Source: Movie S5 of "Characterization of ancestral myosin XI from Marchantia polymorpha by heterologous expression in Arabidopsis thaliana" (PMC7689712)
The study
The authors take the single myosin XI gene of the liverwort Marchantia polymorpha, study the motor in vitro, and express it in Arabidopsis cells and plants to test what it can do there.

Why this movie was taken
It belongs to a set comparing the cytoplasm of wild type, a quadruple myosin XI knockout (xi-1 xi-2 xi-k xi-i), and that knockout expressing GFP-fused full-length Marchantia myosin XI from an Arabidopsis myosin XI promoter (XI-K or XI-2). This movie shows one of the two expressing lines. Epidermal cells of the third leaf petiole are filmed by differential interference contrast (grey, transmitted light); GFP is not shown. Single panel, one image every 0.5 s for about 30 s. Scale bar 10 µm.

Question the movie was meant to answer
Does the cytoplasm move in petiole epidermal cells of knockout plants carrying the liverwort myosin, and if so, how?

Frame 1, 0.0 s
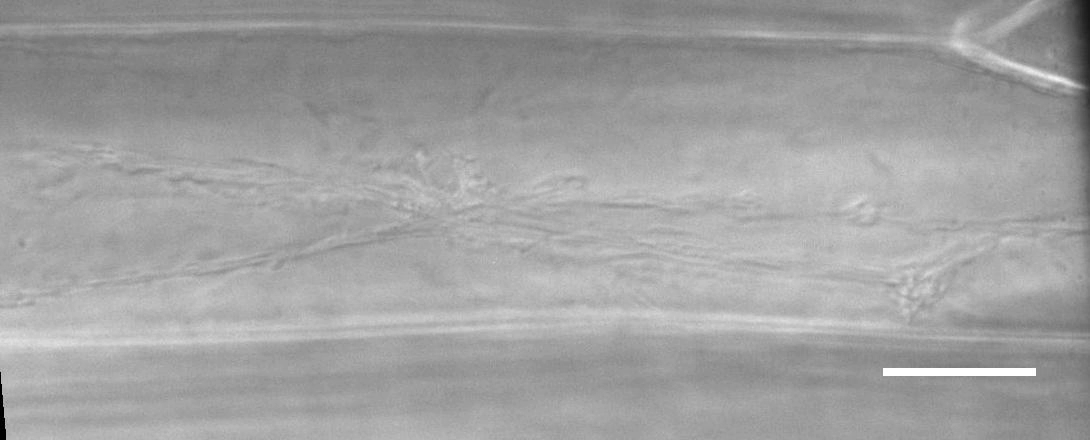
This elongated petiole epidermal cell, about 20 µm wide between its side walls, is probably mostly vacuole, with its cytoplasm confined to a thin layer under the wall and to strands along or across the vacuole. In Arabidopsis, such strands contain actin bundles. Class XI myosins walk along them using ATP, hauling ER and other organelles, and the drag on the surrounding fluid produces cytoplasmic streaming. Losing XI-1, XI-2, XI-K and XI-I is known to slow streaming severely. Here the only replacement is the liverwort's single myosin XI, so the test is whether an ancestral motor can engage Arabidopsis actin and cargo well enough to move the cytoplasm. GFP is not shown, so motor activity has to be inferred from organelle motion.

The cell already has tracks suited to long-distance transport: fine strands run mostly lengthwise, converge on a granular junction in mid-cell, then spread apart again. A second granular mass sits near one side wall, where strands meet at an angle; the close-up resolves it into small, crowded bodies, probably organelles and membrane. A smaller cluster lies on a neighbouring strand. These could be cargo in transit or stalled aggregates. Aligned strands do not prove streaming, and one frame gives neither speed nor direction.

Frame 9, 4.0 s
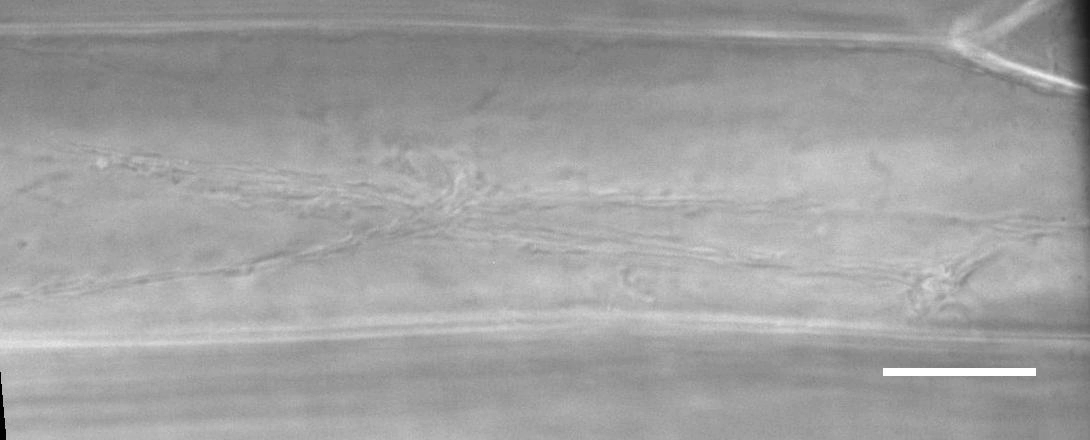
The cytoplasm is moving, and on several tracks at once, with opposite directions already on neighbouring strands. The small organelle cluster on the strand beside the side-wall mass travels toward the mid-cell junction, covering roughly 1.5–2 µm in the first 2 s while stretching out; it can no longer be picked out by 4 s. That makes it cargo in transit rather than a stalled aggregate, and finer material nearer the junction on the same strand runs the same way at about 2 µm/s. On the strand below, leading to the side-wall mass, material flows away from the junction at roughly 2 µm/s. The far strand brings granules in at about 0.8 µm/s, while a lump on the other far strand heads out at about 0.5 µm/s. One-way movement along each track argues against simple diffusion and fits myosin pulling ER and organelles along actin.

The side-wall mass behaves differently. It stays where the strands meet, shifts about 1 µm away from mid-cell and rearranges, with a curved extension forming beside it. The junction also reorganises, while the walls hold still, excluding stage drift. Marchantia myosin XI could drive this, but remaining native myosins or actin remodelling could too.

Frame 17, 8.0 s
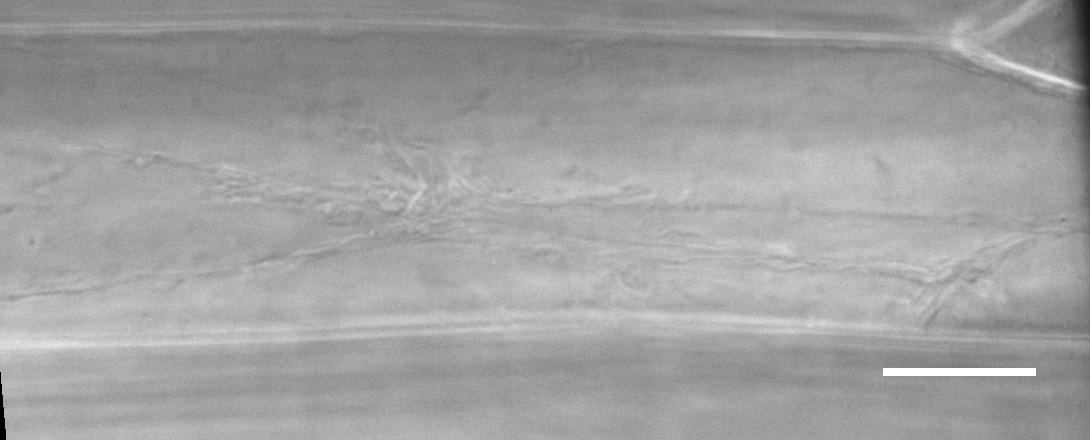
The cell is drawing the side-wall mass out along its tracks, so this was probably mobile material parked where strands meet, not a stalled aggregate. The crowded bodies stay fairly compact until about 5.5 s. They then spread along an oblique axis and by 8 s have given way to slender, roughly parallel strands linking the side-wall region to the lengthwise strand, which keeps carrying material toward this site at about 2 µm/s. Motors pulling ER and organelles along actin could stretch the mass this way, although sliding or rebundling of the actin itself would look similar.

The mid-cell junction takes cargo in on one far strand and sends it out on the other. A single organelle moves inward by about 2.5 µm, unevenly and at roughly 0.6 µm/s on average, and granules build up on that side of the junction. On the other far strand, a lump moves outward by about 4 µm, near 1 µm/s. The junction may therefore act as a crossroads where cargo collects and is redistributed, each track with its own direction and speed.

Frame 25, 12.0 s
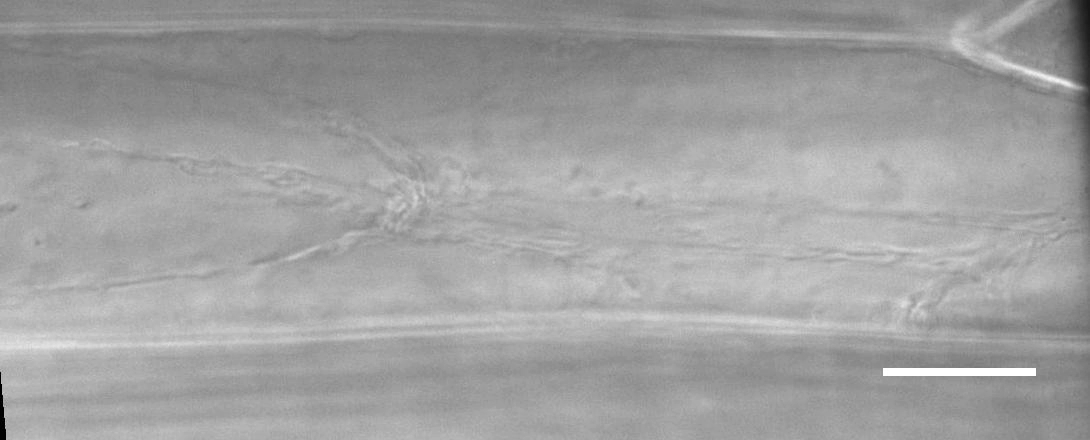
The cell keeps separate inbound and outbound tracks at the mid-cell junction, so the junction looks more like an exchange than an endpoint. On the far strand, a small organelle and a granular clump keep approaching it, each by roughly 3 µm, while granules on the upper strand on the other side also move toward it, at roughly 0.7 µm/s. Beyond the junction, a thickened stretch of the strand just below advances the opposite way, toward the side-wall region, its front moving about 4 µm between 9.5 and 12 s, or roughly 1.5 µm/s. These runs fit motor-driven ER and organelles, although no cargo is seen crossing the junction itself.

The junction also becomes more compact while an oblique branch toward the opposite side wall becomes distinct, its tip advancing about 3 µm from 9 to 11 s, probably through strand rebundling or cargo entering that track. At the side-wall site, the slender strands collapse from about 9.5 s into a rounded knot close to the wall. The drawing-out seen earlier was therefore reversible rather than lasting dispersal, perhaps from changing pull or tension on actin and membrane.

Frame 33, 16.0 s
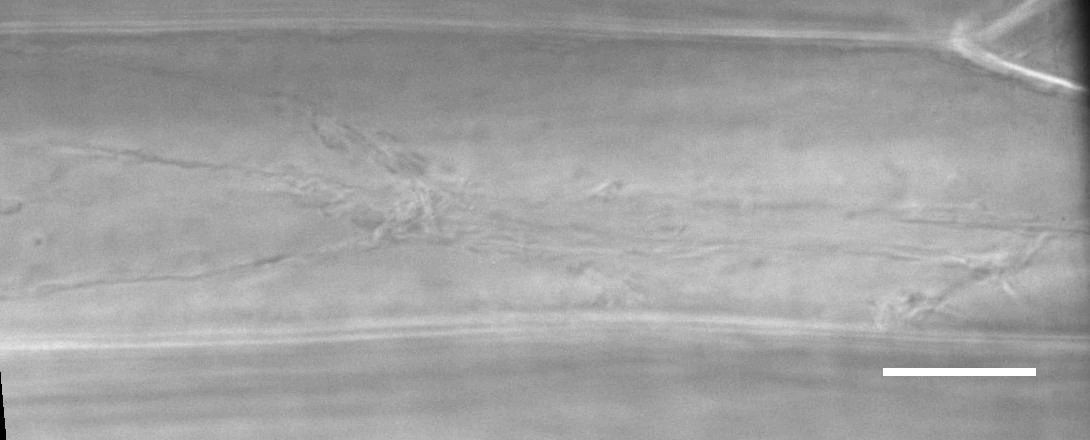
The cell's two-way traffic is now clearest on neighbouring tracks. A dense, probably organelle- or ER-rich body on the middle lengthwise strand moves about 5 µm toward the side-wall strand junction between 12.5 and 16 s, at roughly 1.5 µm/s, stretching as it arrives. Only about 3 µm away, a bulge on the parallel strand travels 2–2.5 µm the other way from 13.5 s, near 1 µm/s, and a small organelle farther along also shifts toward mid-cell, more slowly. Class XI myosins are generally thought to walk toward actin barbed ends, so these neighbouring strands probably contain bundles of opposite polarity. Each strand has kept its own direction since the start, which fits stable bundle polarity better than motors switching direction.

The oblique side-wall strand tightens into a straight cord. The rounded knot at its end holds until about 14.5 s, then loosens and spreads along the wall, supporting reversible organisation. The mid-cell junction loosens too, while granules keep reaching it from the far strand, so delivery and remodelling proceed together.

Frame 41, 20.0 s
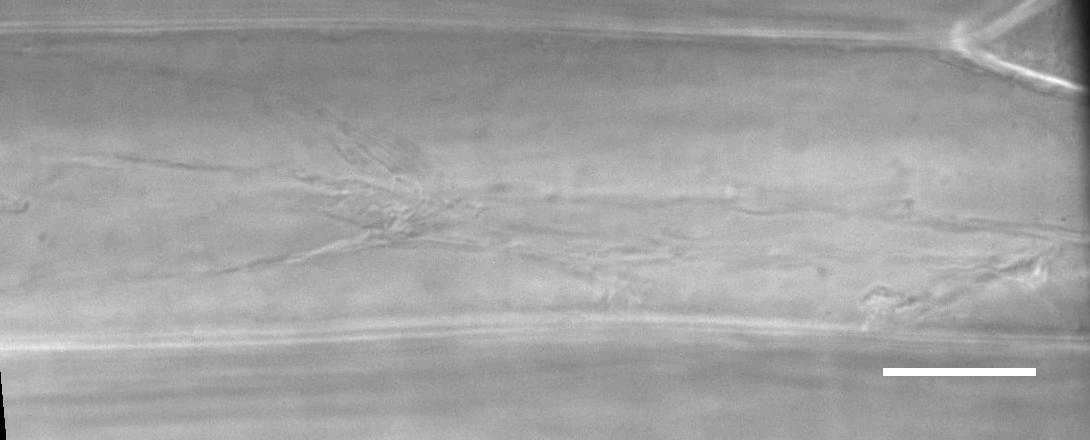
The cell keeps its two-way traffic running, and cargo now passes through the side-wall strand junction rather than ending there. A dense body, probably the one that arrived by 16 s, continues outward along the oblique cord, away from mid-cell. It covers nearly 2 µm by 17.5 s, then slows to about 0.5 µm/s as it compacts. On the parallel strand, the bulge keeps going toward mid-cell, about 4.5 µm in 4 s. Beside and ahead of it, the leading end of a thickened stretch sets off at about 16 s and covers some 10 µm by 20 s, near 2.5 µm/s, the fastest sustained run so far. Two speeds side by side in the same direction suggest differences in motor number, drag or track access rather than one shared current. Such persistence fits motors on polar actin bundles better than random fluctuation, while a small body lying off the main strands near the far end barely shifts.

The wall-side knot rounds up again by 18 s, then flattens, another reversible cycle. The mid-cell junction opens into finer strands as a lengthwise strand beyond it becomes more continuous, probably through rebundling.

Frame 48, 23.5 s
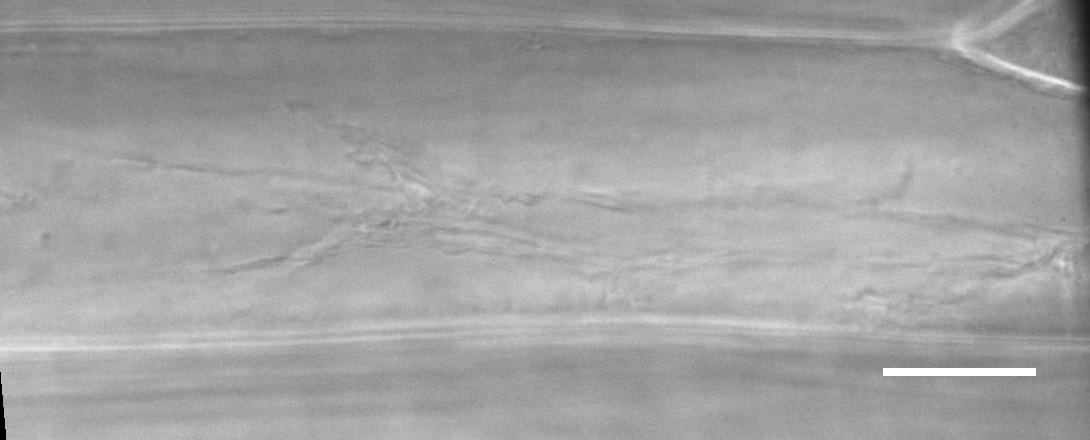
The cell keeps its fastest run going on the parallel strand that carries cargo toward mid-cell. The thickened stretch moves another 8–9 µm in 3.5 s, or roughly 2.4 µm/s. It is not the earlier bulge, which stays well behind it beside the same strand, creeping the same way at about 0.6 µm/s. The dense material on the oblique cord moves outward at only about 0.4 µm/s, and a small body off the main strands hardly moves. Speed therefore differs between tracks and between cargoes travelling side by side, as expected for motor haulage. Motor number, cargo drag or bundle order could set the difference.

The mid-cell junction splits. Its crowded core thins as the loose fan of strands gathers into an oblique rope, whose granular tip reaches toward the opposite side wall from about 22.5 s. A separate clump builds on the strand on the other side of the junction. Motor pulling and actin rebundling probably combine here. The wall-side knot loosens again from about 22 s and spreads away from the cord, another turn of its reversible cycle.

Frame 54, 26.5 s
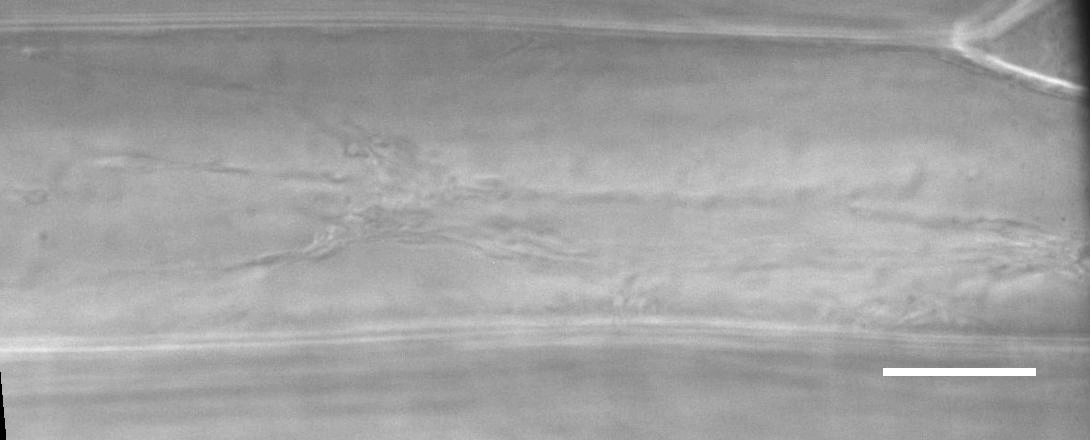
The cell delivers material to the mid-cell junction from both ends while exporting some along other tracks. The fast-moving stretch on the parallel strand travels another 6–7 µm, about 2.3 µm/s, and shortens into a compact bulge as it reaches the junction. From the far strand, a granular clump approaches at roughly 1.1 µm/s. Meanwhile, thick material on the oblique strands extends from the junction toward the side wall, near 1 µm/s, and the granular tip beyond the opposite rope keeps travelling outward, about 4 µm in 3 s. A small body off the main strands still barely moves, so tracks, not bulk flow alone, set the motion.

The junction nevertheless does not simply grow. Its crowded core opens between two clumps, and the rope toward the opposite wall loosens within seconds, suggesting that bundles or attached ER are being pulled apart and regrouped. The wall-side knot stays spread and fades, perhaps partly by leaving the focal plane, and the straight cord beside it fans into several strands. Motors probably both haul cargo and reshape their actin tracks, but DIC cannot separate these processes.

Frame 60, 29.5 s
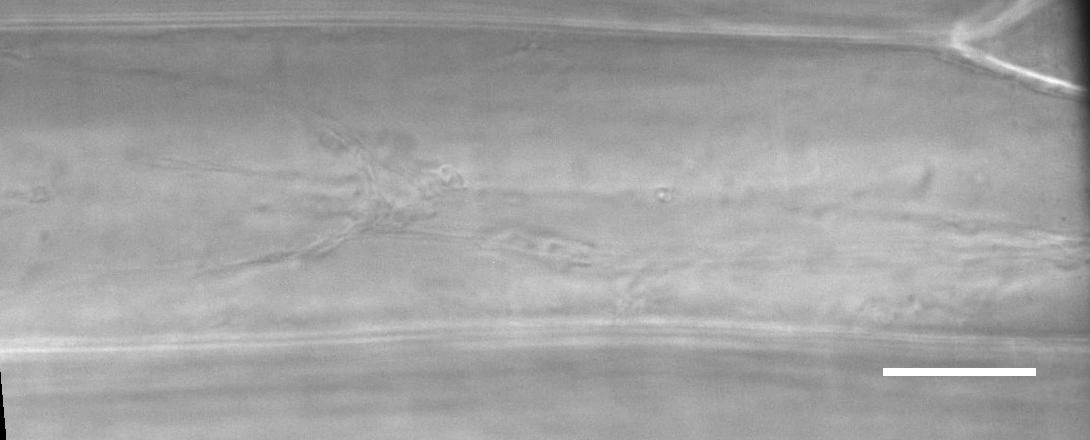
The mid-cell junction now acts as a brake on one cargo. The bulge that ran in at about 2.3 µm/s slows to roughly 0.7 µm/s from 27 s and rounds into a compact body at the junction's edge. Crossing tracks of mixed polarity could cause this by setting motors against each other, though lost motor attachment or a physical obstacle would look similar. Supply continues behind it: a small, round organelle, distinct from 28.5 s, follows the same strand at about 0.8–0.9 µm/s. Farther back, a thick stretch also shifts toward mid-cell, at roughly 1.5–2 µm/s.

Export does not slow. On the side-wall branch, distinct bodies appear and keep moving out at about 0.8 µm/s, and the small tip on the opposite-wall branch continues away at about 2 µm/s until it nears the edge of view at 29 s. The junction's core thins while that rope is rebuilt.

Over 30 s this cell's cytoplasm clearly moves, along tracks that each keep their own direction. The liverwort motor probably drives much of it, since the knockout cell filmed the same way is almost still, but one cell per line limits the claim.

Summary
In Arabidopsis, class XI myosins haul ER and organelles along actin bundles in the thin cytoplasm around the vacuole. This cell behaves as if such transport is working. From the first seconds, each main strand carries material in its own, largely constant direction: one far strand and the upper strand bring it to the mid-cell junction, while the strand leading to the side wall and the other far strand carry it away, the last fading after about 16 s. Tracks only about 3 µm apart therefore run in opposite directions, clearest at 12.5–16 s. This suggests bundles of opposite, stable polarity.

Speeds differ even side by side. On the upper strand a bulge creeps at 0.6–1 µm/s while a thickened stretch ahead of it runs at about 2.5 µm/s from 16 to 26.5 s, then slows to about 0.7 µm/s at the junction. The network is reshaped throughout: the side-wall mass is drawn into slender strands by 8 s, rounds into a knot by 12 s, loosens, rounds again near 18 s and spreads; by 29.5 s the junction's core has opened.

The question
Yes, this cell's cytoplasm moves, along tracks, in both directions, at roughly 0.4–2.5 µm/s. The clearest evidence is the opposed flow on adjacent strands, the drawing-out of the side-wall mass (5.5–8 s) and the fast run (16–26.5 s). Motion is strand-based rather than a uniform stream.

The companion movies support a rescue. Measured alike, trackable bodies in the knockout cell have a median speed of about 0.05 µm/s and almost none exceed 1 µm/s. Here the median is about 0.3 µm/s and 13% exceed 1 µm/s, much like the wild-type cell (about 0.2 µm/s, 13%); the other expressing line is intermediate. Other work also reports that the quadruple knockout abolishes this trafficking (PMC4591342). The limits are one cell per line, few thick strands in view in the knockout cell, and no GFP here to show the motor on the moving material. The companion files follow the supplement's order (one streaming cell, then one nearly still), which favours the XI-K promoter line.

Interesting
1. The wall-side knot compacts twice (about 12 and 18 s) and spreads after each (from about 14.5 and 20–22 s). It may be an ER–actin node under alternating pull, perhaps at an ER–plasma membrane contact. The two cycles are clear, though its late fading may partly be loss of focus; the mechanism is a guess. Imaging labelled ER, actin and a contact-site marker together, with and without a myosin inhibitor, would test it.

2. Fast cargo slows and rounds up at the mid-cell junction (27–29.5 s). Mixed-polarity actin could set motors against each other, though detachment or crowding would fit too. I am fairly sure of the slowing in this one run, and unsure of its cause. Tracking many GFP-myosin particles through crossings of labelled actin would help.

3. A small body off the main strands drifts only about 1.5 µm in 30 s, while another just beside the upper strand drifts about 5 µm in 14.5 s, toward mid-cell like that strand's cargo. Flow may therefore fall off quickly away from tracks, or the first body may be tethered and the second loosely attached. Confidence is low from two bodies; injected inert beads would measure local flow.

